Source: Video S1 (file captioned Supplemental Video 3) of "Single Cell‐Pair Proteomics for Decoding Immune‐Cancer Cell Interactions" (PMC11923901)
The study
The authors build a platform to put one immune cell (human NK92MI natural killer line) with one tumour cell (human K562 leukaemia line), film them together, recover them and measure the proteins of each.

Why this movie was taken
It illustrates the cell-handling step. Cells lie in wells of a 384-well plate on an inverted microscope. A tapered glass capillary on a syringe pump, moved relative to the plate by motorised stages, draws in and dispenses nanolitre volumes; the standard set-up is a 35 µm inner tip diameter and 1 nL/s. Single grey-scale view, apparently bright field, with no fluorescence colours in the frames supplied. Printed titles name the step, and labels in the last frame name the two cells. The red cross is an overlay not explained in the paper. Scale bar 50 µm. No clock is printed; frame interval and playback speed are not stated.

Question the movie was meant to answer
How does the probe handle chosen single cells, and where do the cells end up relative to each other?

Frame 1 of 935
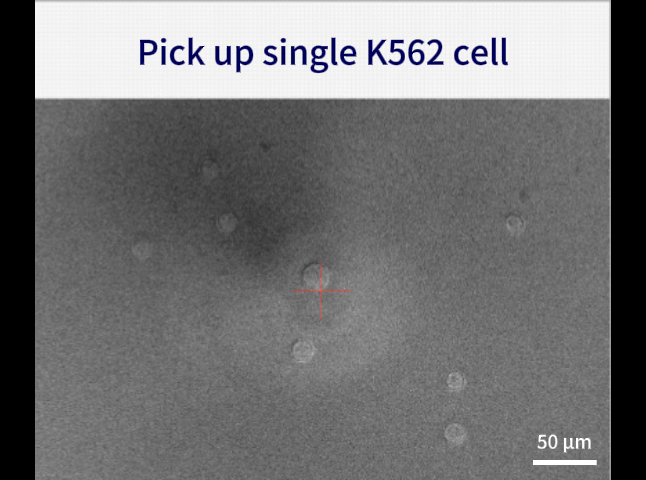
The K562 cells are resting singly on the well floor, and none has yet been picked up. K562 is a human chronic myeloid leukaemia line that grows in suspension, so the cells round up and hold the plastic only weakly, which should let gentle flow lift one without enzymes. K562 cells carry very little MHC class I, the ligand that restrains natural killer cells, and are classic NK targets. NK92MI, an NK line that makes its own IL-2, kills such targets by touching them, forming a synapse and releasing perforin and granzymes. Because killing needs contact, placing one cell of each type together sets up a defined encounter whose protein consequences can be measured in each partner.

Eight or so round cells are visible, faintly outlined by refraction alone, about 15–20 µm across, with no obvious blebs or fragments, though this contrast cannot prove viability. The cell beside the cross, among the largest at about 20 µm, is probably the target. Its nearest neighbour lies roughly 60 µm away, so a 35 µm opening could take it alone. The broad shadow reaching toward it is probably the capillary, out of focus above the cells. No NK cell is identified here.

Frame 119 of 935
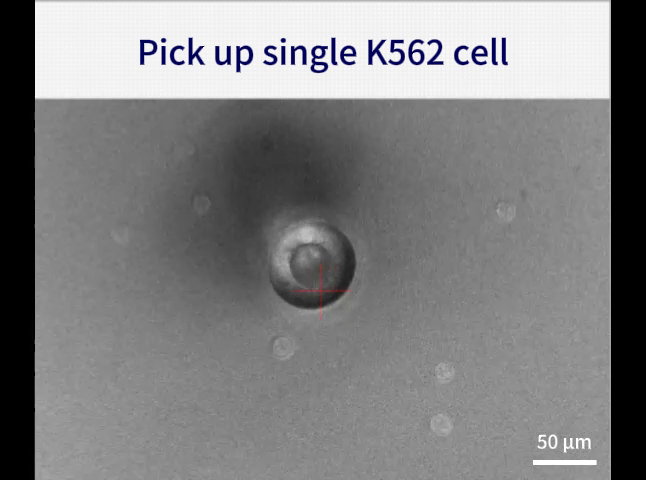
The K562 cell beside the cross has been enclosed by the capillary mouth and was probably drawn into it. The shadow has resolved into a glass tip whose opening measures about 34 µm, matching the stated bore. As the tip came down the target vanished under the glass. The whole field then slid about 18 µm while the tip stayed put, a stage move that brought a rounded feature about 21 µm wide, the target's size, into the mouth. After a second descent its edge was still visible, off-centre inside the sharp rim, then was lost within a frame or two as the tip was nudged a few micrometres. Uptake at about that point is likely, but glass optics could also hide the cell.

Most neighbouring K562 cells were pushed outward by about 5–7 µm at the first descent, and the nearest by about 6 µm more at the second. Medium displaced by the tip probably pushed them, which supports weak attachment. The nearest cell has since crept about 5 µm back toward the mouth while the others held still, as slow inflow would produce. None was captured, so the pick looks selective.

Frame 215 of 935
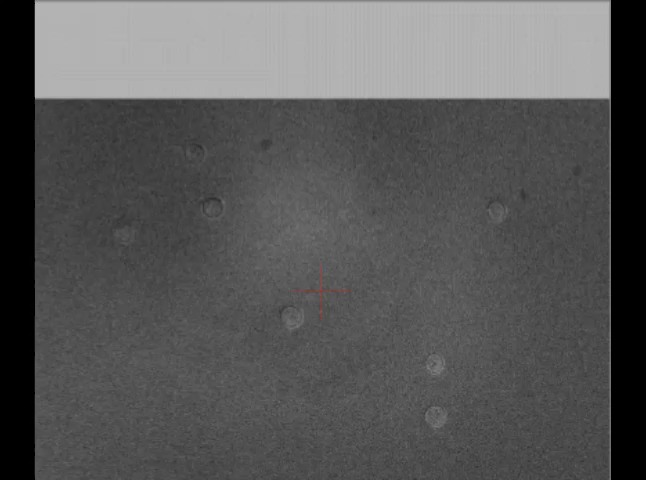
The target K562 cell has very probably been carried off in the capillary: with the tip lifted away, the spot it covered is empty, although the cell was not followed up the glass. All seven neighbours seen at the start remain as separate, round cells, so the pick appears to have taken one cell.

While the tip stayed parked, the nearest neighbour crept a further 7 µm or so toward it, as slow suction would produce, while the others held still. As the tip left, that cell moved about 17 µm further in, and the others moved about 2–9 µm, also converging on the tip site. Such a convergent shift is neither stage drift nor crawling. Probably medium rushed in to replace the withdrawn glass, adding to the suction and reversing the outward push at arrival.

The neighbours' passive sliding again shows how weakly these suspension cells grip the floor. It also suggests a crowded well would risk a second cell being swept in. The dimming is an editing fade, not a change in the cells.

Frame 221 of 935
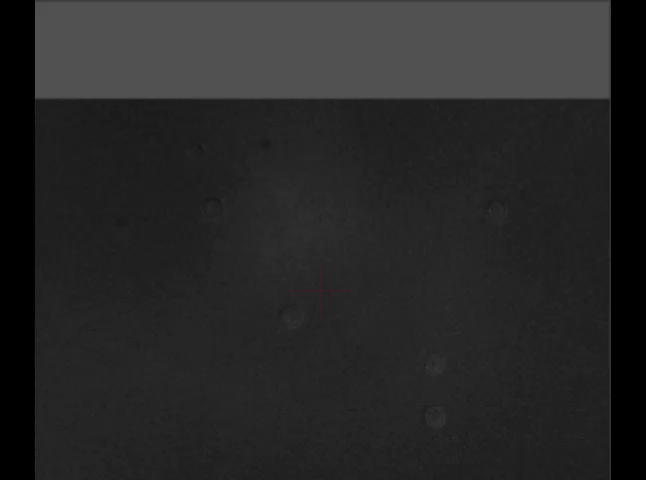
The remaining K562 cells did not visibly change. All seven can still be found, two of them only faintly, and they hold their positions to within a micrometre or two; no cell has re-entered the spot the target left. The pull that drew them toward the tip site is therefore no longer moving them measurably. This fits passive displacement: at this scale viscosity dominates, so a loosely resting cell stops almost as soon as the surrounding medium does, without coasting. The cells also do not spring back, giving no sign of elastic tethers to the floor, though six frames is too short to rule out slow drift or crawling.

The two faintest cells lose contrast as the fade deepens, which is not evidence of lysis or detachment. The picked cell's condition and destination are still unseen, and no NK cell has been identified, so this stretch adds nothing about pairing or killing.

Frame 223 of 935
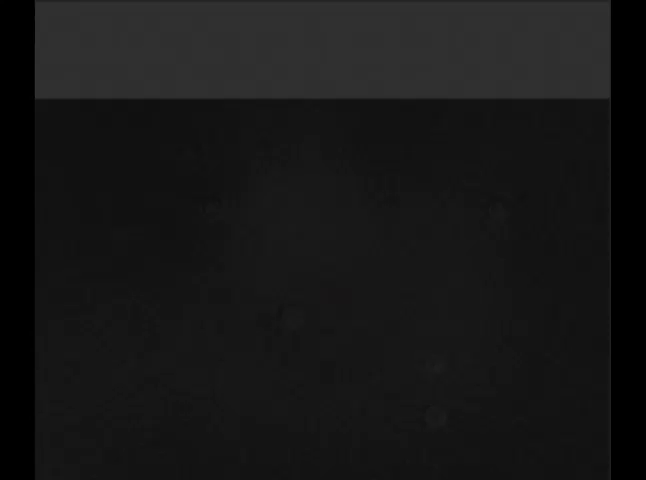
The remaining K562 cells have not visibly changed. Five hold their places clearly and the two faintest leave only traces, both where they were, while the spot the target left is still empty. This extends the standstill seen after the capillary lifted: any leftover flow is too weak to carry even these loosely resting cells over such a short step. Two frames are too few to test for crawling or slow settling.

The cells' softened outlines come from the fade and compression, so they say nothing about swelling, blebbing or membrane damage. The picked cell's fate is still unseen, and no NK cell has appeared.

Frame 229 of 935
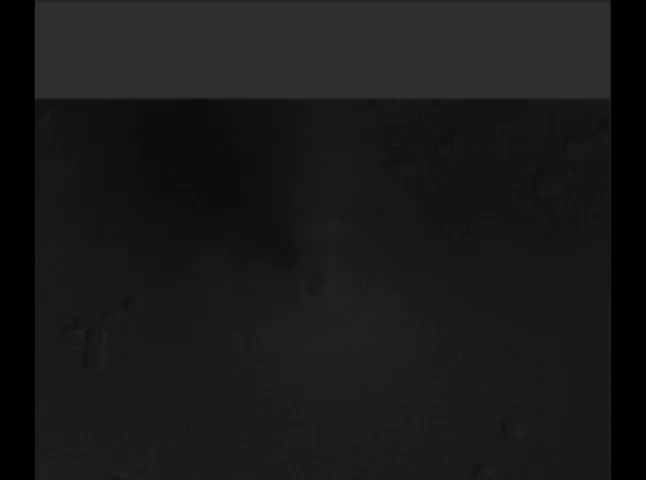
The cells in view are now a different population or a different part of the well: the movie has cut through black, so none of the K562 cells followed so far has moved here or clumped. These are probably the NK92MI cells awaiting their own pick, but no readable title confirms it, and the cell beside the cross could instead be a delivered K562 cell.

Several cells touch in a short chain on one side, while the K562 cells earlier lay singly. NK-92 lines are known to grow in aggregates, probably held by adhesion molecules such as LFA-1 binding ICAM-1 on neighbours. Contact alone cannot identify them, since K562 can also clump loosely.

The cell beside the cross sits apart from the others, which would allow a single cell to be taken without its neighbours. A broad shadow reaching toward it is probably the out-of-focus capillary. No cell moves measurably once the picture returns, and no uptake, pairing or killing is seen.

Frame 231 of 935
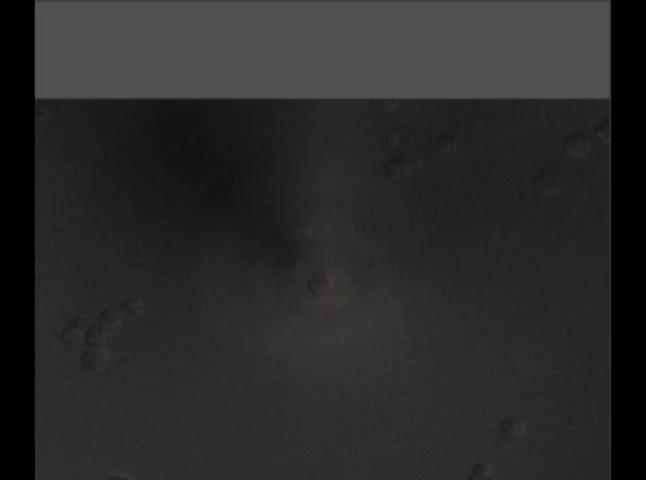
The cells have not visibly changed. As the picture brightens out of the cut, each one that can be matched stays where it was, so no flow strong enough to move them is reaching the well floor yet, and no uptake has begun.

The clearer view does sharpen who is here. The chain resolves into about five or six rounded cells touching one another, which fits NK-92-type aggregation but still does not prove identity. The cell beside the cross is single, round and about as wide as its neighbours. That mildly favours it belonging to the same population, rather than being the delivered K562 cell I offered as an alternative, although the two lines overlap in size. It lies roughly eight cell diameters from the nearest other cell, far more isolated than the K562 target was, so suction should be less likely to drag in a bystander.

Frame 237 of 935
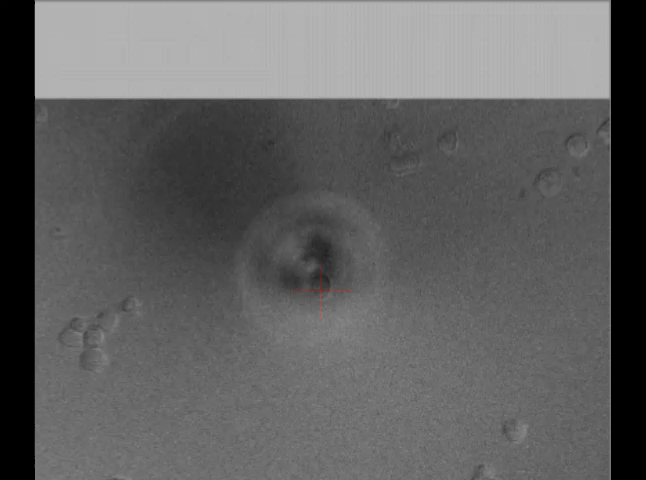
The cell beside the cross is being approached by the capillary but has not yet been taken up. The tip's defocused rings have tightened around it as the glass descends, while a partial round edge persists at the cell's original place. Inflow therefore has not visibly lifted it, though glass optics now hide part of its outline.

The other cells stay put, including the touching chain. Any outward shift is at most a micrometre or two, close to the measurement limit. That fits the tip's height: K562 cells at similar distances, about 150–180 µm from the tip, had moved only about 2 µm at this stage of its descent, and most of their roughly 5 µm shift came as the glass neared the floor. The small movement is thus no evidence yet that these cells hold the floor more firmly.

The chain contains both small and large rounded cells, and a separate elongated body looks like two cells in contact, or perhaps one finishing division. Neither distinguishes NK92MI from K562, so identity remains provisional, and no NK–tumour contact can be claimed.

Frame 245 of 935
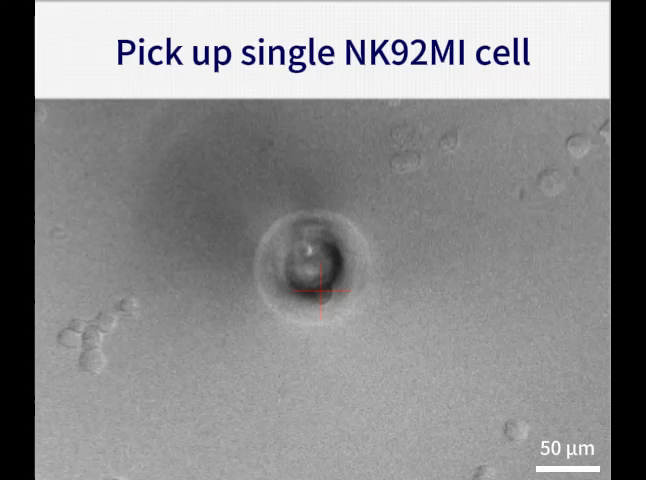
The cell beside the cross is being crowded by the descending capillary but has not visibly been taken up. The title now names this step as picking up an NK92MI cell, which settles the identity of the population and makes a delivered K562 cell unlikely. As the tip's rings tighten, a curved edge that is probably the target's shows just outside the dark inner ring. It lies perhaps 8–10 µm farther from the tip's centre than before, so the cell may have been nudged aside, although refraction by the glass could exaggerate this.

The surrounding NK92MI cells shift about 1–2 µm away from the tip, in several directions, during the quick descent. That divergence supports medium displaced by the glass rather than stage drift, crawling or suction. The touching chain moves together and stays joined, but so gentle a flow hardly tests its adhesion.

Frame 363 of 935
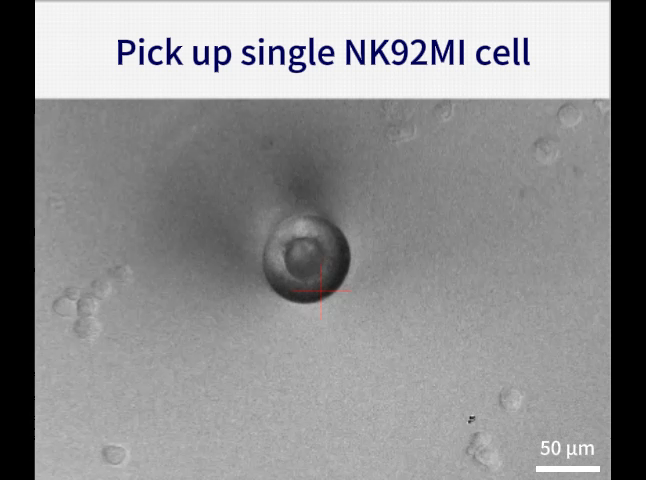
The target NK92MI cell has been brought under the capillary mouth and was probably drawn in. All the surrounding cells first shifted together by about 25 µm while the tip stayed nearly in place, so the stage, not cell migration, carried the target toward the opening. As the glass then reached the focal plane, a rounded, cell-sized feature lay off-centre inside the bore, close to where that stage move should have put the edge I noted earlier, supporting that edge as the target's. The feature persisted for a while, then lost its outline. Uptake out of focus is the likely reason, though glass optics could also hide the cell.

Over that period the other NK92MI cells stayed within a micrometre or two of their places and the chain remained joined. Near a small inlet, inflow weakens steeply with distance, so this isolated cell could be sampled without disturbing others, unlike the closer-packed K562 cells. Removal remains unproven until the tip lifts.

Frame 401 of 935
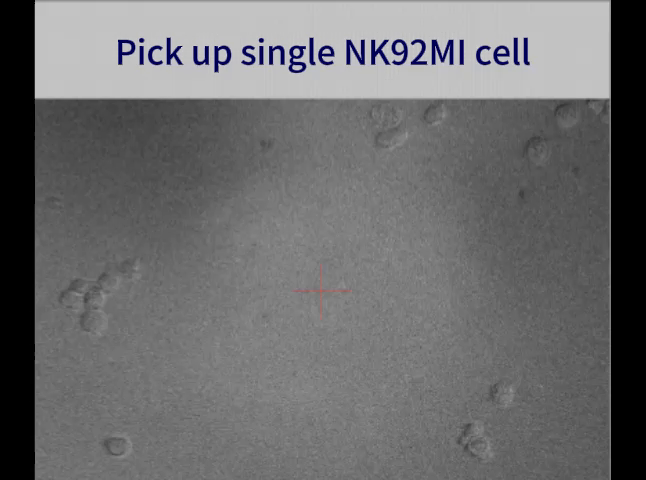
The target NK92MI cell has very probably been carried off in the capillary. With the glass gone, no cell remains where the mouth sat, although the cell was not followed up the bore. The touching cells and other singles remain, so the pick appears to have taken only one.

While the tip was parked, the other NK92MI cells held still; as it lifted, they jumped about 3–8 µm toward the tip site, cells on opposite sides moving in opposite directions, then stopped. A stage move would carry them all the same way, and crawling could not be so sudden. Medium filling the space left by the glass probably swept them inward, which implicates withdrawal more than steady suction. My earlier remark that isolation spared the neighbours therefore holds only for the suction phase.

The chain slid as a unit and stayed joined. Its contacts may be adhesive, but neighbouring cells in similar flow could slide together even if barely attached to one another. No NK–K562 contact is seen yet.

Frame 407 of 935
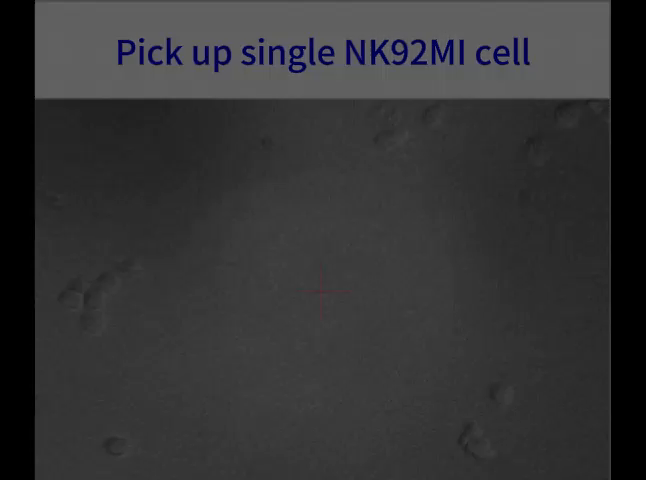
The NK92MI cells left behind have not visibly changed. The touching chain, the smaller groups and the singles hold their places to within the micrometre or two that the fading picture allows, and the target's spot is still empty. The inward pull seen as the glass lifted is therefore no longer moving them measurably, and they do not spring back. The K562 cells stopped in the same way after their pick, as expected for loosely resting cells carried only while the medium flows. So few frames cannot exclude slow crawling.

The cells' flattened, merging outlines come from the fade, not from fusion or lysis. The picked cell's condition and any meeting with K562 remain unseen.

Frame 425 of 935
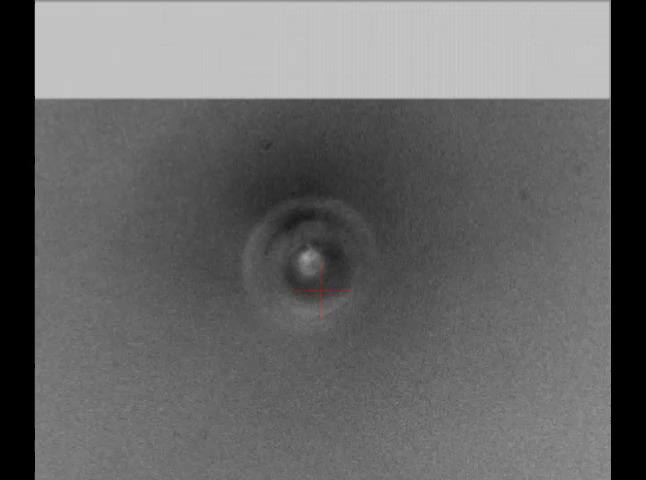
The NK92MI clusters are gone from view because the movie has cut to another place, probably the receiving well. No title names the step yet, and the cells themselves did not disperse. No cell outline is visible on the floor around the capillary, although the defocused glass could hide one beneath it. An empty floor would matter biologically: without bystanders, a delivered NK cell and tumour cell could contact only each other, so protein changes in either could be traced to that pairing.

The capillary is already above the floor, with rings still out of focus. The bright spot at its centre stays put and is probably light passing through the bore, so it cannot be taken as a carried cell. No release, contact or killing is seen.

The small specks reappear in the same places after the cut, so they probably lie in the optics and are not cells or debris in the well.

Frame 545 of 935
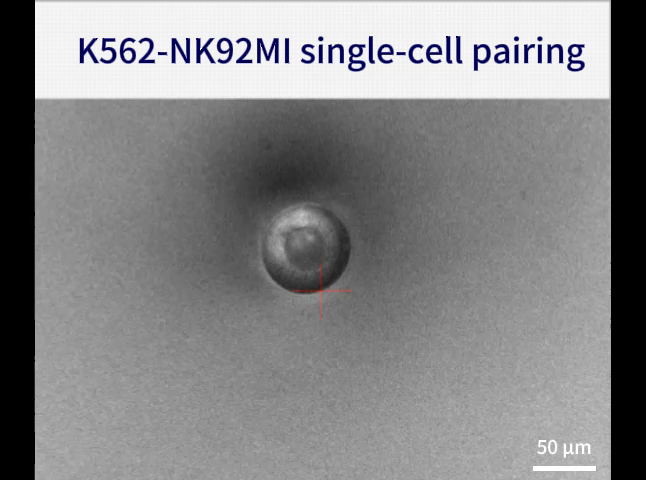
The K562–NK92MI pair has reached its delivery step, which the title now names as single-cell pairing, but neither cell is visible yet. The capillary came down quickly to near the floor and has since stood still. Its mouth holds a faint mottled patch, but no cell-like outline passes through it, and no cell appears outside the rim. The earlier bright spot spread out as the tip focused, supporting transmitted light rather than a cell.

The floor once veiled by defocused glass is now visible and bare, strengthening the case for a bystander-free well, although the tip could still cover a cell.

The pump may be pushing medium out slowly, but nothing here reports flow. At the standard 1 nL/s, medium would average about 1 mm/s through this bore, so a cell could exit between frames. The roughly 35 µm mouth could place both cells within about a cell diameter, favouring contact, but no synapse or killing is shown.

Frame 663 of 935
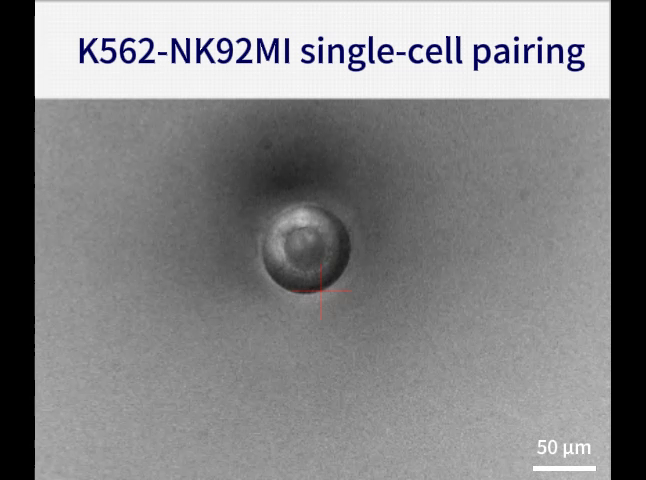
Neither the K562 nor the NK92MI cell has visibly emerged, and the system has not measurably changed. The capillary stays parked near the floor. The mottled patch in its mouth varies only slightly, with no cell outline crossing it, and the surrounding floor remains bare.

The pause limits what the flow could be doing. Both cell types slid readily when the glass arrived or left, so a cell pushed out by strong flow would probably have been carried past the rim into view. The cells may still be higher in the bore, or already settled beneath the mouth, hidden by the glass. A slow dispense, or waiting for cells to sink, would fit either case. My earlier point that a cell could exit between frames does not by itself explain why none is visible afterwards. Contact and killing remain unobserved.

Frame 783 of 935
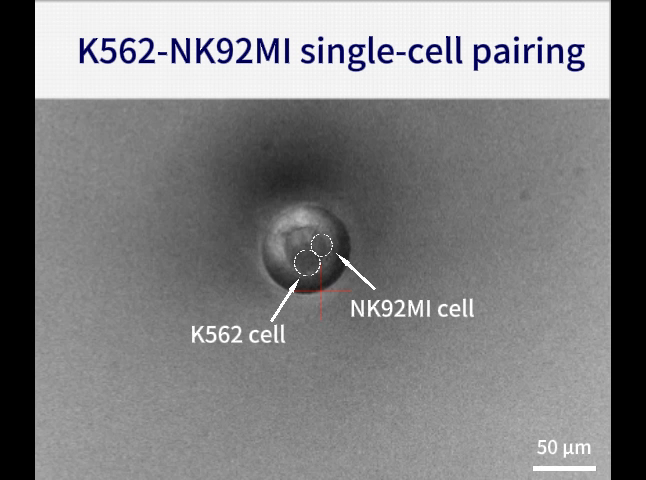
The K562 cell has probably reached the capillary mouth, followed by the NK92MI cell. After the long standstill, a rounded, dark-edged feature about 20 µm across forms in the bore over some ten frames, before anything is drawn; the K562 outline, about 21 µm wide, then appears almost over it. Some sixteen frames later a second dark edge appears next to the 17 µm outline labelled NK92MI, at the same moment as that outline. The pattern then holds still. The NK92MI boundary itself cannot be traced.

The two steps suggest the cells arrived separately, K562 first. If one capillary carried both in the order picked, the NK92MI cell should leave first, so they may have been loaded or delivered separately, or changed order in the bore. This remains a guess.

The outlines essentially touch, with centres about 18 µm apart, and both extend past the bore's edge, so the cells may lie just below the tip, though refraction could shift them. The bare surroundings leave no visible competing partner. Apposition would let NK receptors sample the target, but adhesion, a synapse and killing are not shown.

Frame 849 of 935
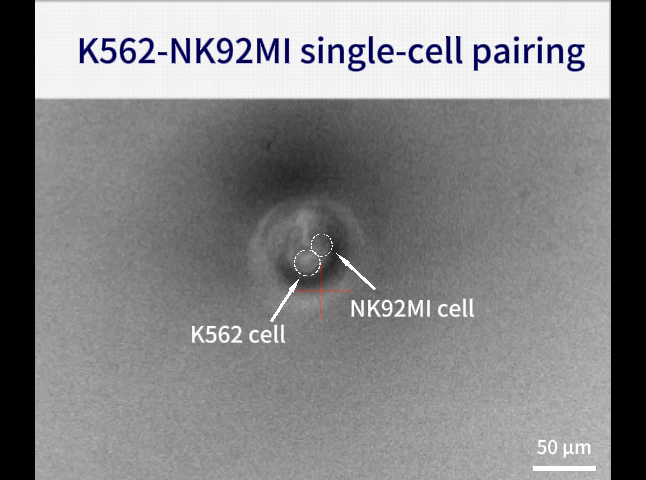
The K562–NK92MI pair is probably starting to be left on the well floor. Nothing in the mouth visibly changed for most of this stretch, then the capillary began to lift straight up late and quickly, its sharp rim spreading into defocused rings. The area inside the K562 outline turned from dark to a pale, rounded patch, which could be the cell showing through as the glass clears or just light refocused by the tip. The NK92MI area stays mixed in tone, with no independent edge.

This is a risky step for the pair: earlier withdrawals swept cells inward by up to about 17 µm, and here the same inflow could press the partners together, shift them or lift them. The outlines are fixed drawings, so their stillness does not show that the cells held position. Adhesion and killing remain untested.

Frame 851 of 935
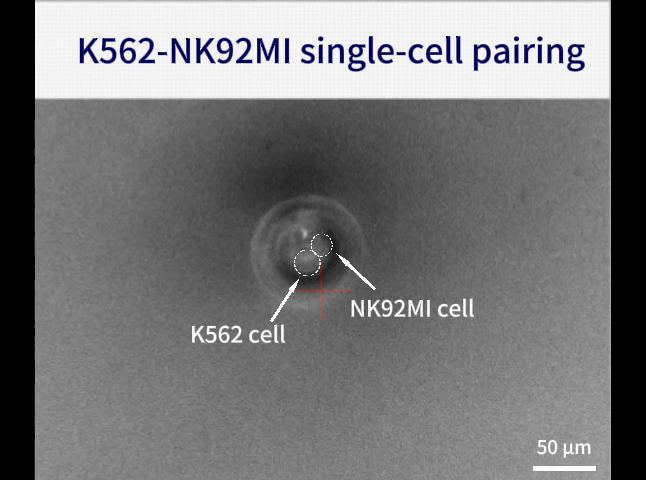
The K562–NK92MI pair still cannot be seen to hold its place, and neither cell has clearly emerged from under the glass. The capillary is probably still lifting: its rings have reorganised and a small bright spot has returned inside them. A similar spot was present when the tip hung above the floor before delivery, so this one is more likely light through the bore than a cell.

Within the K562 outline, the pale rounded patch has faded to an upper band as the rings changed. This weakens my suggestion that it was the cell showing through, because a resting cell should keep its edge while a refocused glow would shift with the glass. The NK92MI area remains grey and without a boundary. Medium may be flowing in beneath the rising tip, but no visible cell or particle reports it. The title and labels stay bright while the image darkens, so the dimming is optical and says nothing about the cells' health. Contact remains only annotated.

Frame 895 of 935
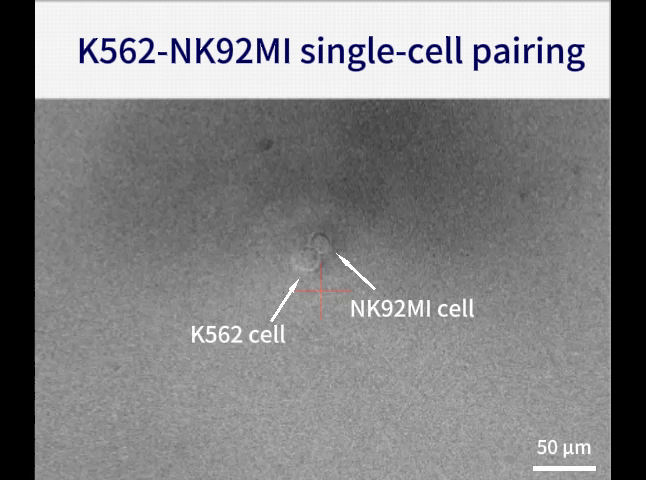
The K562–NK92MI pair is now on the well floor. With the glass lifted well clear and the drawn outlines gone, two rounded cells appear in their own right, their edges touching or overlapping in projection. The labelled K562 cell is about 20 µm across and its NK92MI partner somewhat smaller. Contact is thus no longer only annotated, and no bystander cell is visible.

The capillary cleared in fast steps with pauses, yet both cells lie within about 2–4 µm of their outlines. Cells near the tip's axis probably feel little sideways pull because inflow converges there from all sides, unlike the off-axis neighbours swept in earlier. If the outlines were drawn from this later view, however, the match says nothing about stability during the lift.

Both cells remain round, without obvious blebs or a broad flattened interface. Receptor engagement could begin, but a synapse or killing, which in other work usually takes minutes to hours, is not shown.

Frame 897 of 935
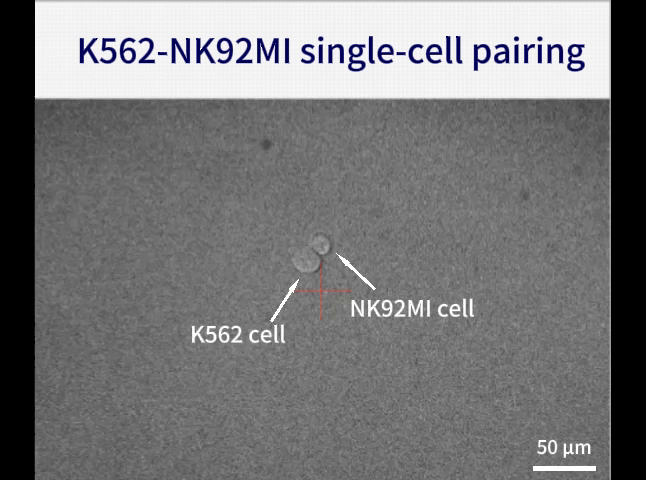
The K562–NK92MI pair remains together on the well floor, now free of the capillary's optical influence. As the last shadow vanishes within a frame or two, each cell keeps its position to within a micrometre or two, with centres still roughly 17 µm apart. Any final flow therefore left no measurable displacement. The abrupt clearing could be an edit, however, so the elapsed time is unknown and the pair's stability cannot be used to infer adhesion.

The evenly lit field shows no third cell, strengthening the case for an isolated one-to-one encounter. The NK92MI cell has a compact outline. The K562 cell's upper edge is broken and blurred toward its partner, but image detail is poor just after so abrupt a change, so this cannot be read as spreading or pressing together. The cells' crisper relief comes from restored illumination, not activation. Receptors may be engaging, but no synapse or lytic response is visible.

